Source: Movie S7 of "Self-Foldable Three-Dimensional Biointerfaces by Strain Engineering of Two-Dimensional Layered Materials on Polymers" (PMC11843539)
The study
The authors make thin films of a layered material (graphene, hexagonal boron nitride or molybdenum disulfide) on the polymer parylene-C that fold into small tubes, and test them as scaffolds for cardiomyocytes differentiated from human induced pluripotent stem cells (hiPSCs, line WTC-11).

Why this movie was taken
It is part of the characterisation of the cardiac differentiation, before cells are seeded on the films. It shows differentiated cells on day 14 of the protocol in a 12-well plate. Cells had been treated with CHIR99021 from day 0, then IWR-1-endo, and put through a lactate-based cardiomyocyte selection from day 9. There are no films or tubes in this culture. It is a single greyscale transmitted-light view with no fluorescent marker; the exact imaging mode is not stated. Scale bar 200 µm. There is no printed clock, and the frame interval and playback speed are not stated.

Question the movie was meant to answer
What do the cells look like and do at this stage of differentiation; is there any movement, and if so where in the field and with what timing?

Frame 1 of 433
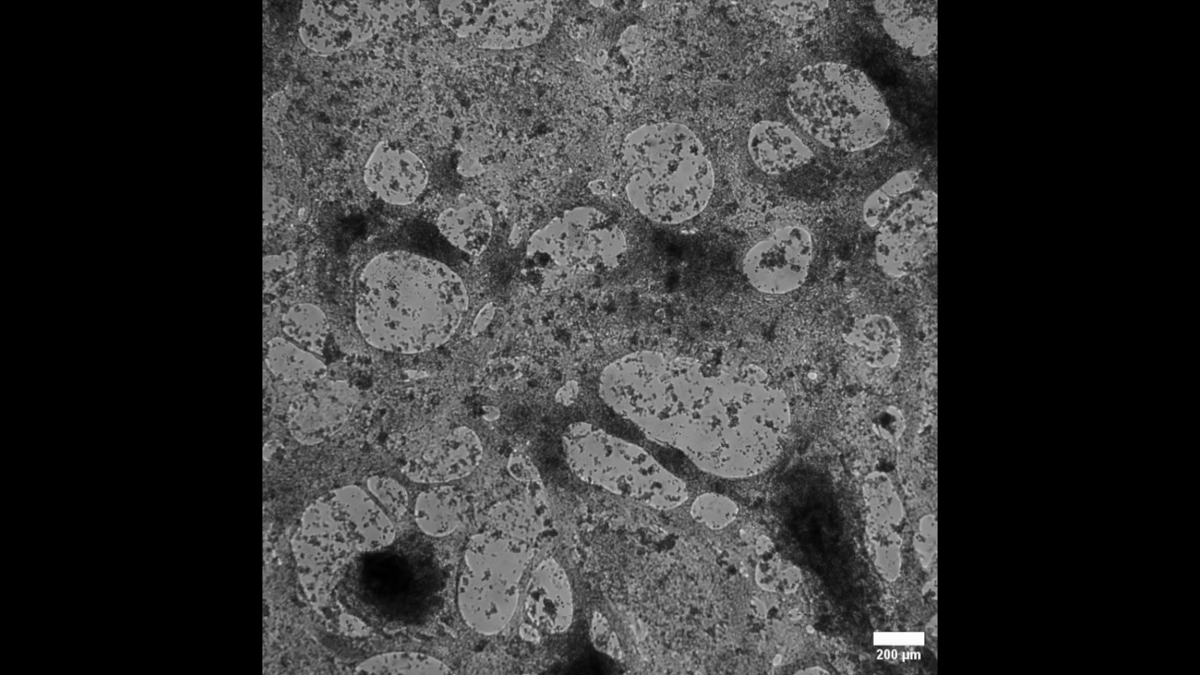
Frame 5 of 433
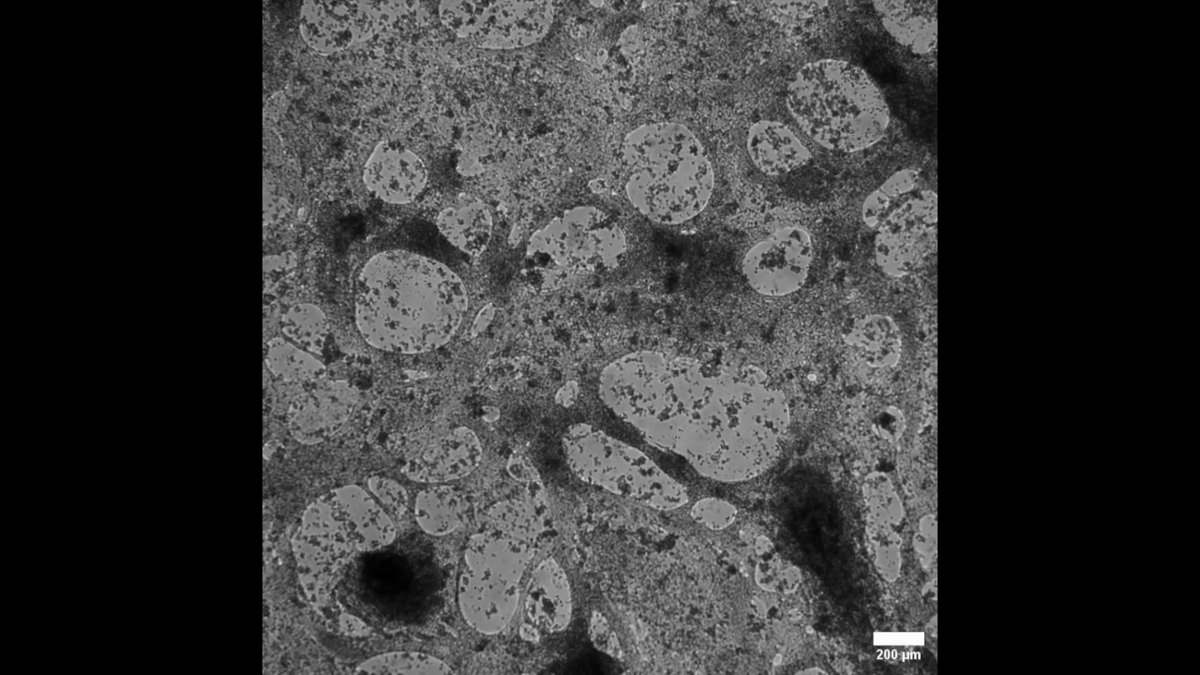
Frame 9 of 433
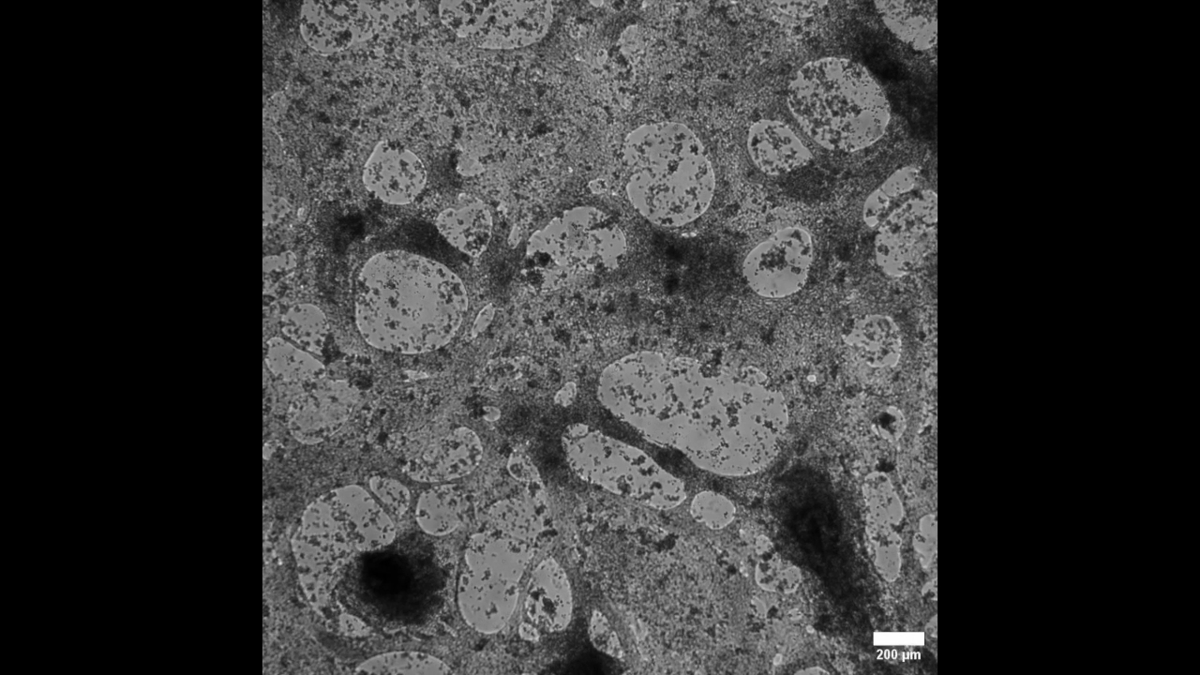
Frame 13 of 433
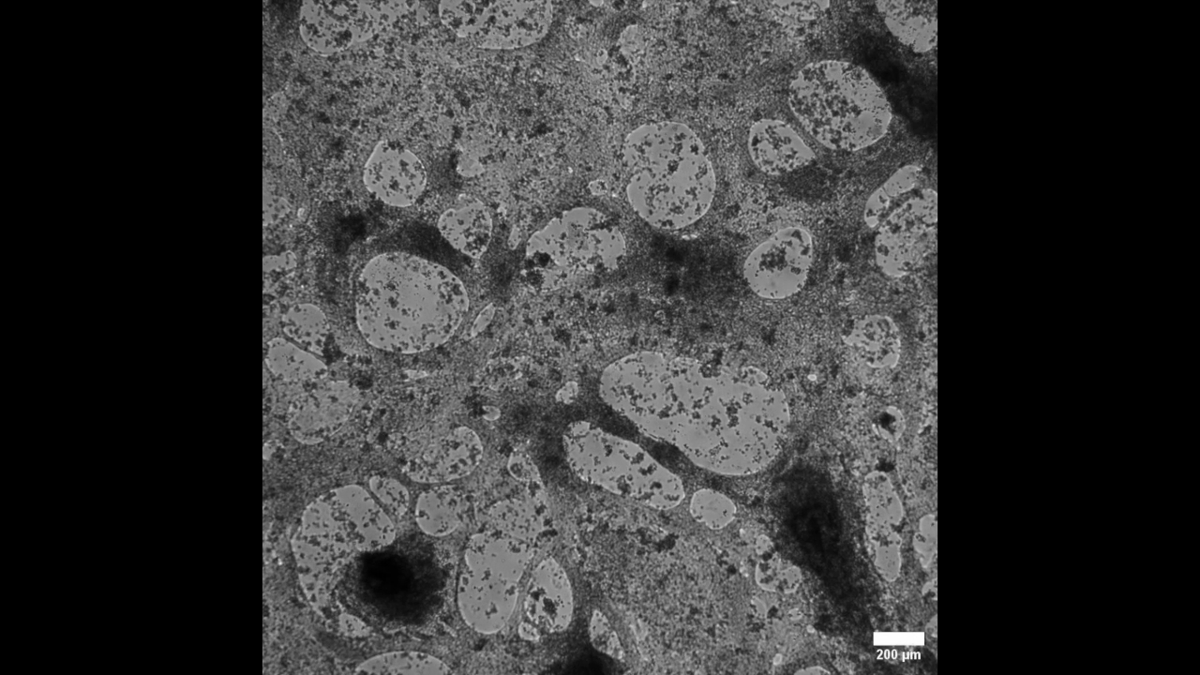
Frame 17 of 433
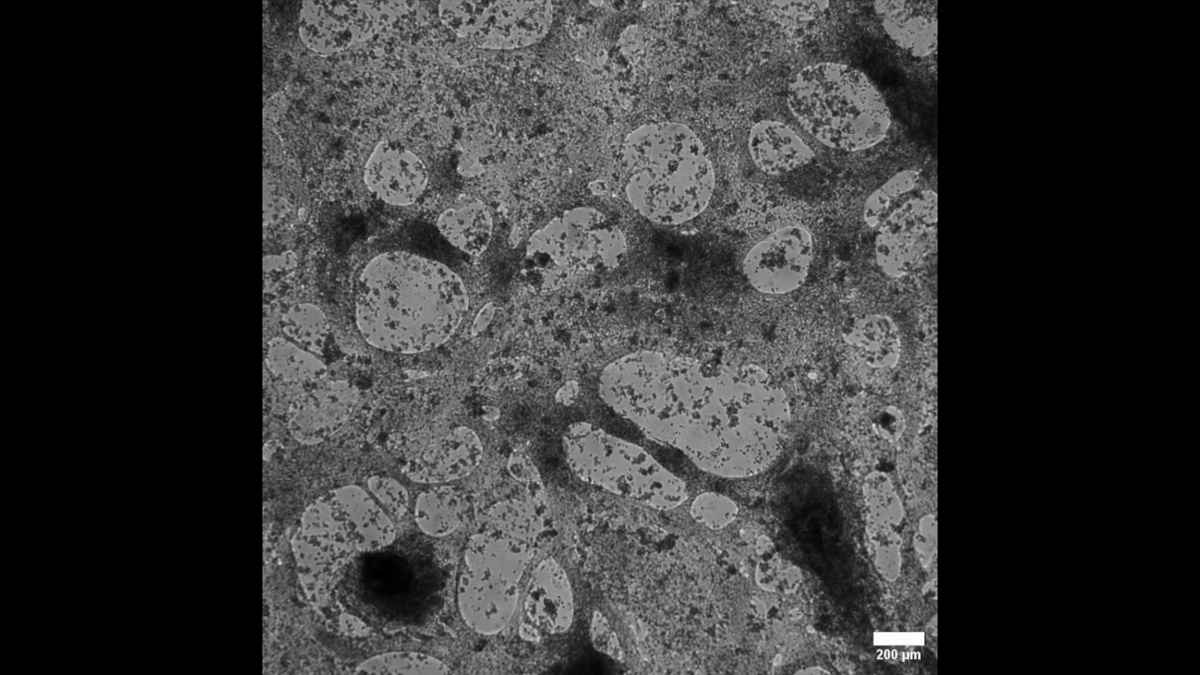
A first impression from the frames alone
Shortening is handed around the sheet for most of each cycle, with no shared resting phase: slow conduction, re-entry or mechanical relay. Seen: the bridge, central tissue and upper-right tissue take turns in a fixed order, and some region is always moving. By the earlier notes, the sequence takes about 12-13 of 16 frames over about 1.5 mm. The kymograph shows the bridge almost never at rest and no missed beat in 26-27. Established: well-coupled cardiomyocyte sheets activate almost together compared with the length of a beat, and a wave circulating around an inexcitable hole can be as regular as a pacemaker. Inference: the openings could act as anchors for a re-entrant wave, or could force detours through narrow, poorly coupled strands. Passive pulling between regions that start together but differ in duration or stiffness could give the same motion.

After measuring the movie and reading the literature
A heart-cell sheet beating on two clocks
In one movie of lab-grown human heart cells, most of the tissue that could be timed tightens in order from bottom to top on every beat, while the upper-right corner beats about 1.3% more slowly and the tissue between the two moves with both rhythms.

The reader said that shortening is handed round the sheet in a fixed order with no common rest, and proposed slow conduction, re-entry around the openings, or mechanical relay. What is missing comes first: there is no voltage, calcium or real time, so every cause below is inferred. This is one field in one movie.

Most of the sheet that can be timed does share one rhythm. The bridge beats every 16.28 frames with no missed beat in 26, and left neck and right side follow with nearly constant lags. Seven of 14 sites agree within 0.01 frame in period, and three more within 0.02. Among 309 points that shorten faster than they lengthen, timing is ordered from bottom to top at about 113 µm per frame, beyond a shuffled control. At every phase more than half of the moving tissue is in motion, although some of it is surely pulled.

The upper right does not keep this order. Three of three corner sites run slower, near 16.5 frames, and slip about a third of a cycle during the movie. The slip appears in raw brightness too. Between the territories, at three of three sites, bridge and corner motion together predict later movement better than either alone. The strip's changing motion is therefore best read as two beats added.

Two measurements caution against calling the corner fully independent. One of its two lag series stops drifting in the last six or seven beats, and its small timing wobble resembles the sheet's at two of three sites, though at a third of the size or less. Weak coupling or mixed-in pull could explain both.

Re-entry is not shown and not excluded. A plane fits better than rotation near all eight openings, but the plane had more freedom. At the largest opening only 6 of 14 ring points could be timed; they run in one sense over about 6 of 16.3 frames, and the loop is not closed. Unequal twitches and passive stretch on rigid plastic remain a real rival for the main order. I favour slow or delayed activation in a patchy sheet with a poorly coupled second pacemaker.

The source paper says only that beating is observable. Its staining shows a network with holes and 61.2% cardiomyocytes, and reseeded spheroids beat at differing rates. Delayed and disconnected clusters are known. What is left as new is the measured mechanical sum of two nearby rhythms, in one field.

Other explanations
RE-ENTRY AROUND AN OPENING IN VIEW. The decisive test, a closed loop of timings, could not be completed: only 6 of 14 ring points at the largest opening had usable active timing. For: those six run in one sense, about 11 frames at the left node, 12.6 at the bridge's left end, 15.6 at right and 16-16.7 at top; lower right and upper left are untimed. Rotation near the opening below the bridge fits fairly well (0.83). Against: near 8 of 8 openings a plane wave fits better (0.90-0.98; rotation at most 0.83), but the plane had two fitted parameters and rotation none, so this comparison favours the plane. The timed part of the loop spans about 6 of 16.3 frames. Likelihood 0.1. A loop larger than the field: untested, 0.1.

UNEQUAL TWITCHES OR MECHANICAL RELAY. For: known on rigid plastic (PMC9299844); bridge ends change length in opposite senses. Against: ordered lags of many frames along one direction. Untested without calcium or voltage. Likelihood 0.25 for the locked part.

PROGRESSIVE OR WEAKLY COUPLED DELAY INTO THE CORNER. For: shared wobble shape at 2 of 3 sites, late flattening of one lag series. Against: wobble size only 0.08-0.31, no dropped beat in 26. Likelihood 0.15.

TRACKING OR CODEC ARTEFACT. Against: raw intensity agrees; the same method gives constant lags elsewhere; pulse off-frequency. Likelihood 0.02.

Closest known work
Nearest paper opened: PMC7511828 (passages). Excitation crosses an hiPSC-CM sheet one way while contraction starts at several sites in another order; passive stretch suggested. Same: order of motion need not equal order of excitation. Differs: synchronous sheet, one rhythm.
PMC9299844 (passages): rigid plastic gives multiphasic shortening and stretch although action potentials are identical. Same: passive pull. Differs: one rhythm.
PMC7210299 (passages): clusters that delay conduction and cluster pairs without conductive paths in differentiating hiPSC-CM layers. Same: structural basis for delays and uncoupling. Differs: optical mapping, mostly transferred cells.
PMC13586264 (passages): label-free plane and spiral contraction waves; simulated at 80 mm/s. Same: motion as wave read-out. Differs: engineered syncytia, one wave at a time.
PMC8178324, PMC7031392, PMC13405318: abstracts only.
What is left as new: the measured sum of two rhythms, 1.3% apart, in the strip between two territories of one sheet (n=1 field). Not found in 10 or fewer searches, which is not proof of absence.

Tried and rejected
- Peak displacement as activation time: direction and pull change it; used strain along tissue-only lines, keeping points that shorten faster than they lengthen. This selection is a proxy for active contraction, not proof.
- Divergence maps: opening edges give false stretch and shortening pairs.
- Averaging the upper right onto the bridge clock: invalid because it drifts; both clocks fitted.
- Closed-loop test around openings: incomplete, 6 of 14 points at the largest opening; my earlier reading that the wave passes on both sides is withdrawn.
- Whole-bridge length: ends move in opposite senses.
- Absolute speed: frame rate unknown. If real time at 30 frames/s, 3.4 mm/s; at 10 frames/s, 1.1 mm/s; examples only.

